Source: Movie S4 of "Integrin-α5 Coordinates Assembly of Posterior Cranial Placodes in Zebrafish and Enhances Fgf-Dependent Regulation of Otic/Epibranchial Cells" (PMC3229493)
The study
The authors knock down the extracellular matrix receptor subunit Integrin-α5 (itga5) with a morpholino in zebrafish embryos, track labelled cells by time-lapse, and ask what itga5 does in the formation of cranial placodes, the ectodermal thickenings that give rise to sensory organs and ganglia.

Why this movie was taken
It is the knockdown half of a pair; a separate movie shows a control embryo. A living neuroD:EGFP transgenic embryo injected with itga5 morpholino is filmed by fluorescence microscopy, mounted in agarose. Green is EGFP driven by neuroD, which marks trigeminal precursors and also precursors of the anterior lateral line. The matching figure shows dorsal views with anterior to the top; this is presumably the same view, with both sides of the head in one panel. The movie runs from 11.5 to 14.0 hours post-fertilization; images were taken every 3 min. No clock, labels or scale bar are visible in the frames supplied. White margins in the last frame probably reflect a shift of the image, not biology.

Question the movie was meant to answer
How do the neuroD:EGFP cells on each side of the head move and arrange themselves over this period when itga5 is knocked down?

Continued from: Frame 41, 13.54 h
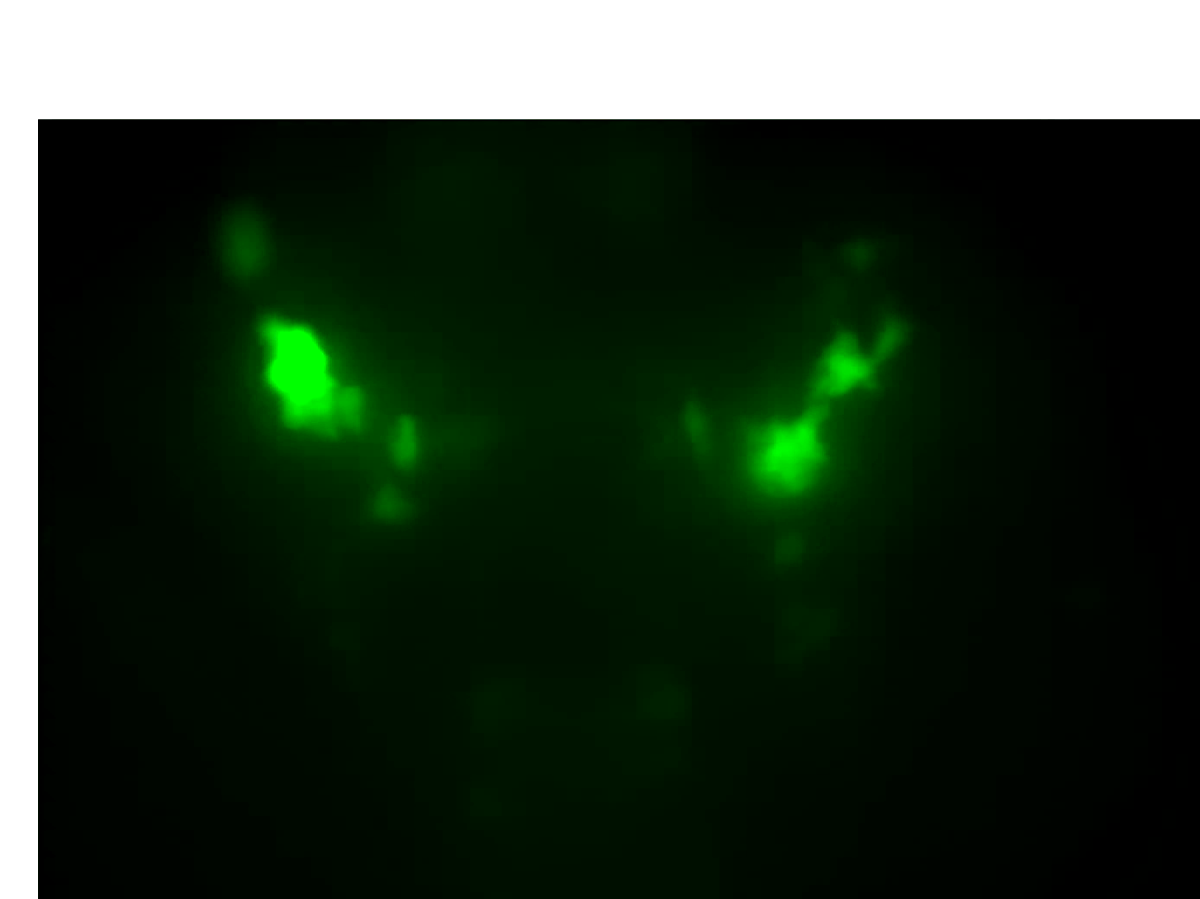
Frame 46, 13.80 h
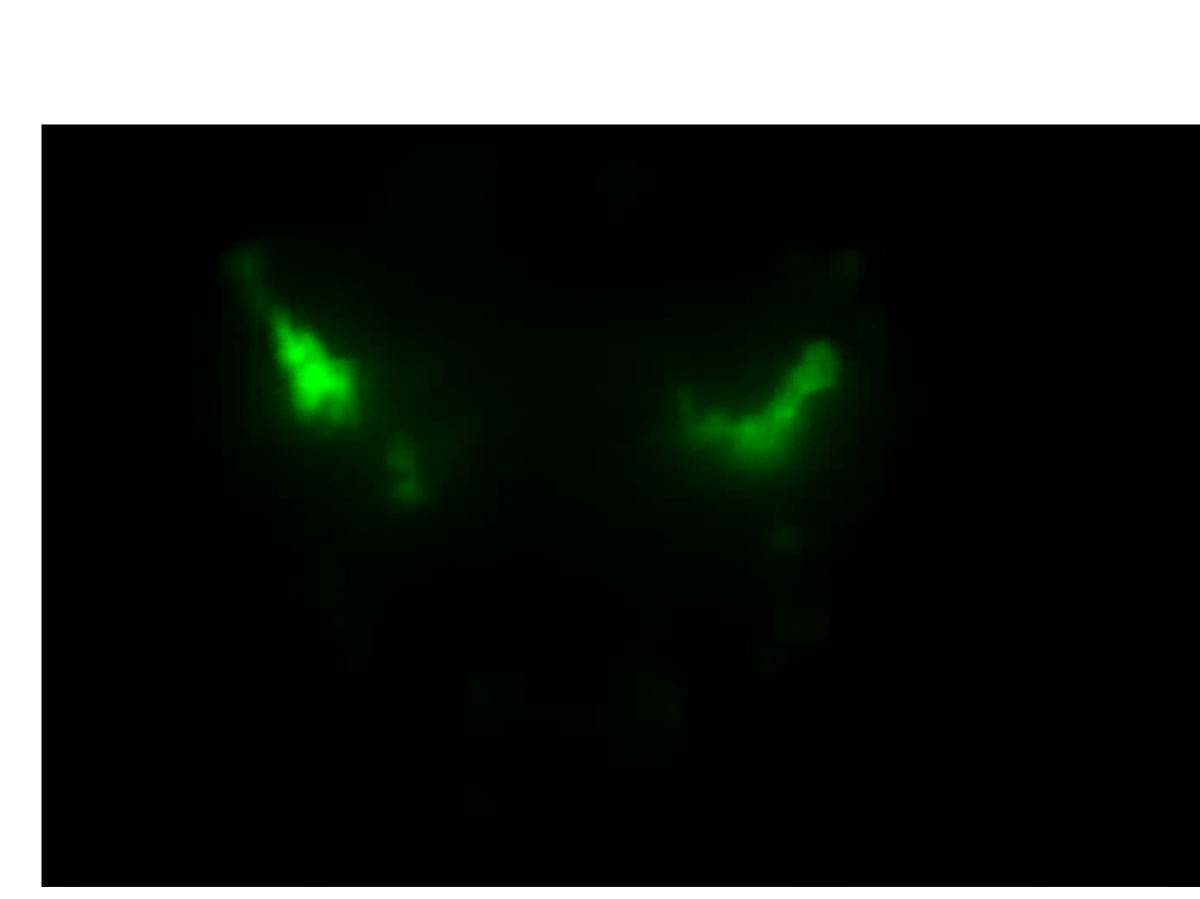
The right-hand precursors now form one continuous but elongated group, so Integrin-α5-depleted cells can join across gaps without rounding up into a compact placode. The bridge to the anterior group broadens until the two groups form a single band. The posterior cluster also extends an arm medially and meets the spindle-shaped cell by about 13.69 h. That contact holds through 13.80 h, unlike the brief one near 12.83 h, so this cell was not permanently lost. Cadherin adhesion probably holds the chain together, while weak fibronectin traction might limit its compaction. The stretched anterolateral cell shortens toward the anterior end, leaving a faint element outside.

On the left, the mass tapers forward and a thin strand links it to the dim anterior cell by 13.80 h, perhaps a protrusion drawing that cell in. The two posteromedial cells close up but stay separate from the mass. Cells and background dim together from 13.74 h, so this is not evidence of neuroD loss, and the lobes now visible in the left mass may reflect reduced saturation.

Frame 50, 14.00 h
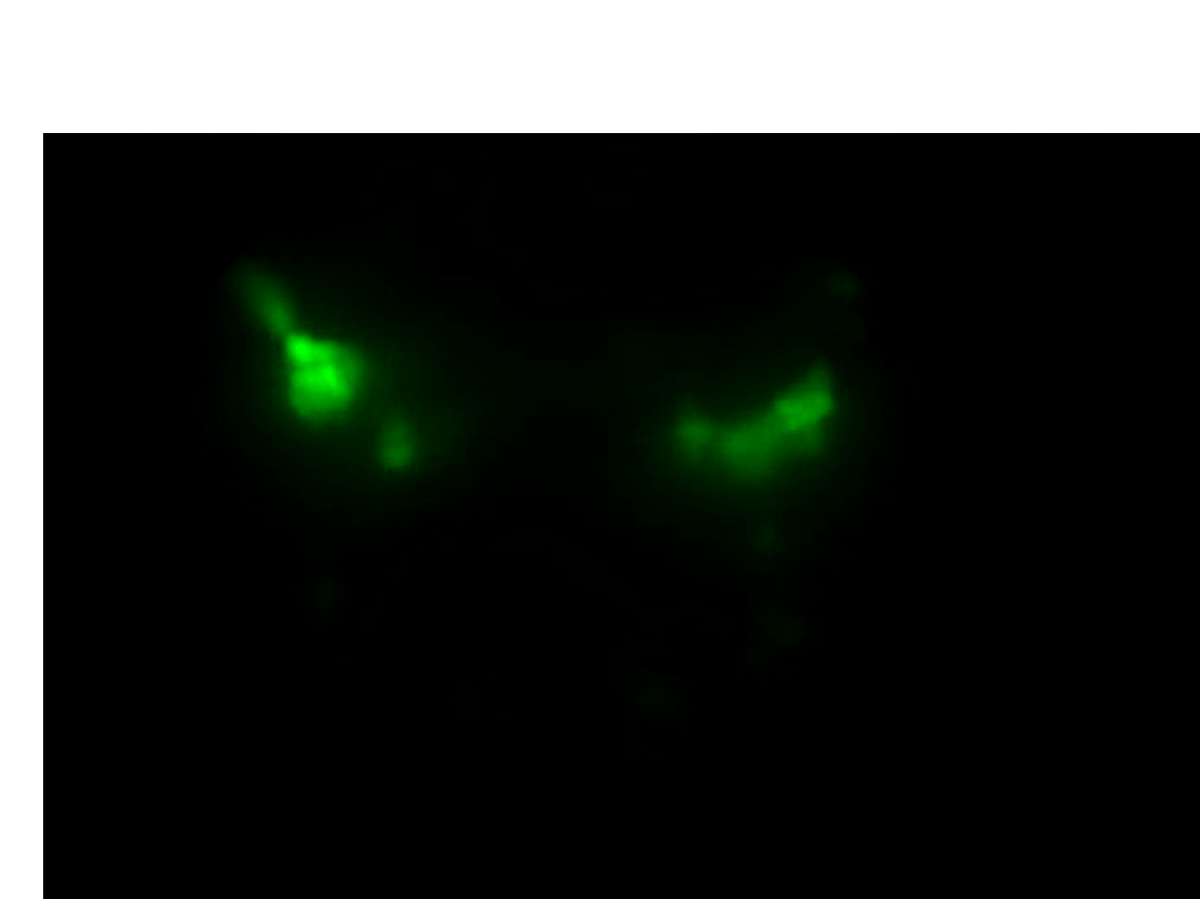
The Integrin-α5-depleted precursors keep rearranging, but neither side ends as a single rounded placode. On the left, the mass draws back from its anterior taper and rounds up, while the strand to the dim anterior cell lengthens and thickens into a rod. That cell has barely moved, so my suggestion that it was being drawn in is weakened; it may be a stretched cell tethered by adhesion. The two posteromedial cells condense into one body and move forward, narrowing their gap to the mass.

On the right, the band's anterior end settles back, so the band swings to lie more across the head. Its length falls by less than a tenth and it does not thicken, so it has turned more than it has compacted. The spindle-shaped cell shortens its anterior limb and rounds, while its link to the band thins to a dim neck, so that contact may be loosening.

Over 2.5 h, the precursors moved and cohered, but assembled piecemeal and late. In the control embryo at 14.0 h each side is one smooth, nearly round to oval mass; here the labelled cells are about as spread as the control's were near 12.5 h. This fits impaired matrix guidance with cell-cell adhesion retained, though one embryo of each kind cannot exclude a difference in staging or overall health.

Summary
Trigeminal precursors, which express neuroD, normally gather from scattered ectodermal positions into a compact placode on each side of the head. Integrin-α5 with β1 binds fibronectin and could supply traction, guidance or tissue order. At 11.5 h the knockdown cells have switched on neuroD but lie dispersed, as separate clusters on the left and a long anterior-posterior file on the right, without the dense posteromedial group that the control already has on each side. Until about 12.1 h they move and exchange neighbours with little net gathering, and the right file partly breaks up. From about 12.5 to 12.83 h they consolidate locally: the left clusters merge into an oblique band, and the right file shortens. By 13.54 h a bridge joins the two right-hand groups, and by 13.8 h they form one band. At 14.0 h the left has a rounded mass with a rod-like anterior extension and a separate posteromedial body; the right has an elongated band lying more across the head. EGFP keeps rising against steady backgrounds, so neuroD reporter expression continues, and faint cells beside the hindbrain, perhaps anterior lateral line precursors, appear on both sides as in the control. Cell-cell adhesion probably supports this aggregation; in chick, losing N-cadherin disperses trigeminal placodal neurons (PMC9475207).

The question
The knockdown cells move, converge and cohere on both sides, but in steps, through small groups that join, part and rejoin. The left assembles around one strongly expressing mass and leaves cells outside it; the right changes from a file into two groups (12.83 h), then a bridged pair (13.54 h) and an oblique band (14.0 h). Neither side forms a single rounded placode. In the control embryo, trailing cells feed steadily into a posteromedial group, and each side is essentially one rounded mass by about 12.8 h. By 14.0 h the knockdown cells are only about as gathered as the control's near 12.5 h, so in this pair assembly is delayed and less orderly rather than blocked. Individual cells can be followed only partly, because overlap, saturation and focus obscure identities, and one embryo of each kind cannot exclude staging or general health effects.

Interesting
1. The two sides approach each other late. Their separation falls by about 30% in the knockdown, mostly after 12.75 h, and by about 40% in the control, mostly before it. Labelled landmarks in the forebrain and hindbrain do not narrow in step, so tilt or shrinkage of the head is an unlikely cause in the knockdown; the right side does most of the moving. Migration of the cells or convergence of the surrounding ectoderm could carry them. I am fairly sure of the approach, less of its cause; tracking unlabelled ectoderm would separate the two.

2. The sides assemble differently, the left more compactly and the right mainly as a band. The control's right side is also more scattered at first, but it catches up, so asymmetry alone is not a knockdown effect while its persistence may be. Variable knockdown, unstable assembly without matrix guidance, or tilt could contribute; measure both sides in many control and knockdown embryos in 3D.

3. The right medial spindle-shaped cell leaves the file, touches the cluster shortly before 12.83 h, separates, reconnects by 13.69 h, and is held only by a dim neck at 14.0 h. Contacts may be exploratory, with adhesion sometimes recapturing strays. I am moderately sure; membrane labelling, mosaic knockdown and cadherin perturbation could test it.

